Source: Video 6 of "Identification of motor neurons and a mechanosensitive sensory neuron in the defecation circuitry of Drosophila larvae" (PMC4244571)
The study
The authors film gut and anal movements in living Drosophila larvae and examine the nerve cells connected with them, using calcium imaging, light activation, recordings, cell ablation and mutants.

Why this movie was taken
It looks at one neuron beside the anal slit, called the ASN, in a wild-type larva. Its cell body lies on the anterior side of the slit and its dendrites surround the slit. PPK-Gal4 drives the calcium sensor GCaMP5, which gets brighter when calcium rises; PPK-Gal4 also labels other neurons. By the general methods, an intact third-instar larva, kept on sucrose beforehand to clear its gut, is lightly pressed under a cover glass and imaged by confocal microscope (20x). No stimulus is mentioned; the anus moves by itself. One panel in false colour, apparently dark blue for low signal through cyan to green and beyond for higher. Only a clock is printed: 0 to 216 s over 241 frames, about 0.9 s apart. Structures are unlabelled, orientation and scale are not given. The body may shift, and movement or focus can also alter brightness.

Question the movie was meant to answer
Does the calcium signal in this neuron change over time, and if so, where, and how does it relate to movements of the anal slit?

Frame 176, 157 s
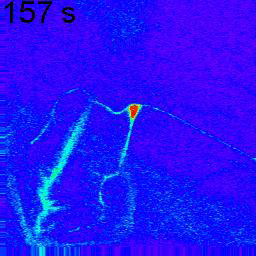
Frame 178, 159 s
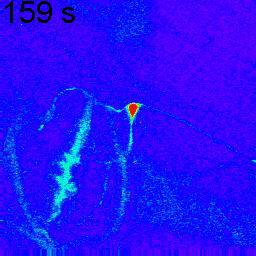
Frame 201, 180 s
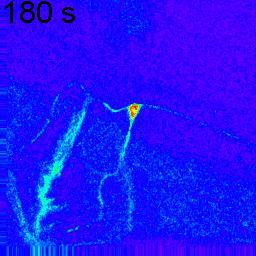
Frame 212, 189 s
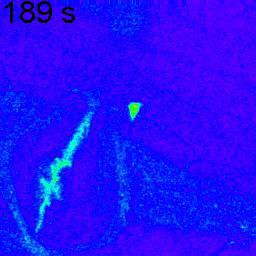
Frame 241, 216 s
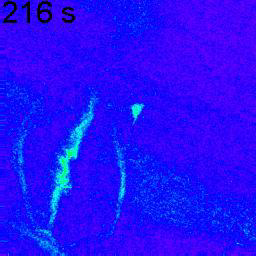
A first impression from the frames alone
ASN calcium falls on its usual schedule although the anal region stays pulled outward: a phasic or adapting response. Seen: after the 180 s onset the folds stay almost as far apart as at the peak until about 186 s, and the slit is still tilted away from the soma at 189 s. The axon is nevertheless almost lost by 183 s, and the soma falls from saturation to a moderate level by 189-190 s, about as fast as after the five episodes in which the tissue recoiled within 2-3 s. Held displacement therefore does not hold calcium up. Inference: the ASN may report the onset or speed of anal dilation rather than position, or may adapt within 1-2 s. Alternatives are that the dendrites slip free of load, or that calcium channels inactivate. It is a single natural experiment, and focus also drifts late in the movie.

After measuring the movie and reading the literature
Anal stretch neuron fades while tissue stays spread
In one of six natural openings filmed in one fly larva, the anal stretch neuron's calcium signal rose and then faded on its usual schedule although the tissue around the anus stayed spread about four times longer than usual; whether the neuron itself stayed stretched that whole time could not be seen.

The deciding test, a controlled ramp-and-hold stretch with the dendrite visible throughout, cannot be run from this movie. What follows rests on one held event of six, in one larva.

The ASN is a sensory neuron whose dendrites surround the larval anus. In Video 6 it lights up at each of six openings. In the first five the tissue springs back within about 3 s, so a neuron that measures how far the anus is open and one that marks the moment of opening would look alike. The sixth event could separate them.

Fold spacing rises from 94-97 px at rest to 111-114 px in events 1-5 and falls below 105 px after three frames. In event 6 it reaches 116 px and stays at or above 105 px for 14 frames, about 12.6 s. The first reader was right about the hold and understated its length.

Calcium does not follow the hold. Half-decay of the soma comes 9.0 s after onset in event 6, against 8.1-9.0 s in events 1-5. Soma peaks are clipped, so the unclipped primary dendrite matters: it falls from 0.168 to 0.043 between frames 201 and 205. Over those frames its branch point stays at the stretched position and its loop stays 54-57 px from the slit, whereas after recoil that distance is 43-46 px. For 3-4 s, then, the signal fell in a dendrite still visibly displaced.

Several measurements weaken this. The slit gives back 6-7 of its 17 px shift at frame 203; the right fold is near rest by frames 208-213, so the late hold is carried by the left fold; muscle background steps at frame 200; and the dendrite is too dim to locate after frame 205. A later slow re-spreading without a soma response points the same way as adaptation, but there the right fold only returns to rest position. In Video 9 the one long opening of five shows calcium falling to 0.57 before closure, yet also the latest half-decay of the five. That fits adaptation over seconds, not a strict onset detector.

So the observation is confirmed, and the reading that ASN calcium is phasic or adapting is the best single explanation at about even odds; partial unloading is the main rival. Speed coding and channel inactivation are untested.

The passages and figures opened (Figures 5, 6, 5 supplement 2) never compare response with opening duration. Phasic stretch coding is known in larval chordotonal neurons (PMC11418168). This is a plausible new case of a known kind.

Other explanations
1. Dendrites or sphincter partly unloaded while outer tissue stayed spread (posture or pressing change). About 0.32. For: slit moves back 6-7 px of 17 at frame 203; right fold near rest by 208-213; muscle-area signal steps at frame 200; slit width in the hold is 9-11 px, noisy, between rest (8-9.5) and peaks (10-12). Against: branch point and loop-slit distance stay at stretched values through frames 204-205 while the signal falls; held slit position is like the event-4 peak.
2. Focus shift dims the neuron. About 0.08. For: background step and dim axon. Against: soma decay overlaps the other events and the soma stays sharply outlined; defocus copying the normal decay would be a coincidence.
3. Slow or clipped indicator hides a tonic response. About 0.05. Against: maintained drive should keep the signal up, yet it falls well below clipping; the dendrite is not clipped.
4. Calcium follows the motor command or a brief twitch rather than stretch. About 0.05. Against: the paper reports loss of the response in nompC mutants despite similar stretch (Video 8 caption). Not excluded for the time course.

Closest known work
Nearest opened: PMC11418168 (passages). Larval lch5 chordotonal neurons fire transiently to velocity or acceleration of ramp-and-hold stretch, without tonic spiking. Same: phasic coding in a larval stretch receptor. Differs: ciliated chordotonal neurons, controlled stimulus, spikes. Left as new: a possible instance in the PPK-positive anal neuron during a natural opening, in calcium only, n = 1.
PMC4244571 (source, passages opened): same neuron and stretch-linked calcium; does not relate it to duration or speed.
PMC6624193 (passages opened; abstract opening): deformation and calcium tracked together in larval multidendritic proprioceptors; word search found nothing on held stretch.
PMC8907247 (not opened; abstract): says most biological sensors preferentially encode change.
From memory, unchecked: NOMPC currents adapt quickly, which would make this expected; my searches did not retrieve those papers.

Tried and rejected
A first fold tracker failed on the left fold in event 6, where muscle brightens beside it; replaced by continuous path tracking on lower rows, checked on a kymograph. Fixed-path axon intensity was unreliable in event 6. Slit width was too noisy to prove that the lumen stayed open. Frame 233 (registration failure) was excluded. Loop positions after frame 205 are noise picks and were not used. The small slit jerk at frames 19-20 brings no visible bump on the soma decay, but the decay is steep there and it was not used. No repeated frames were found.

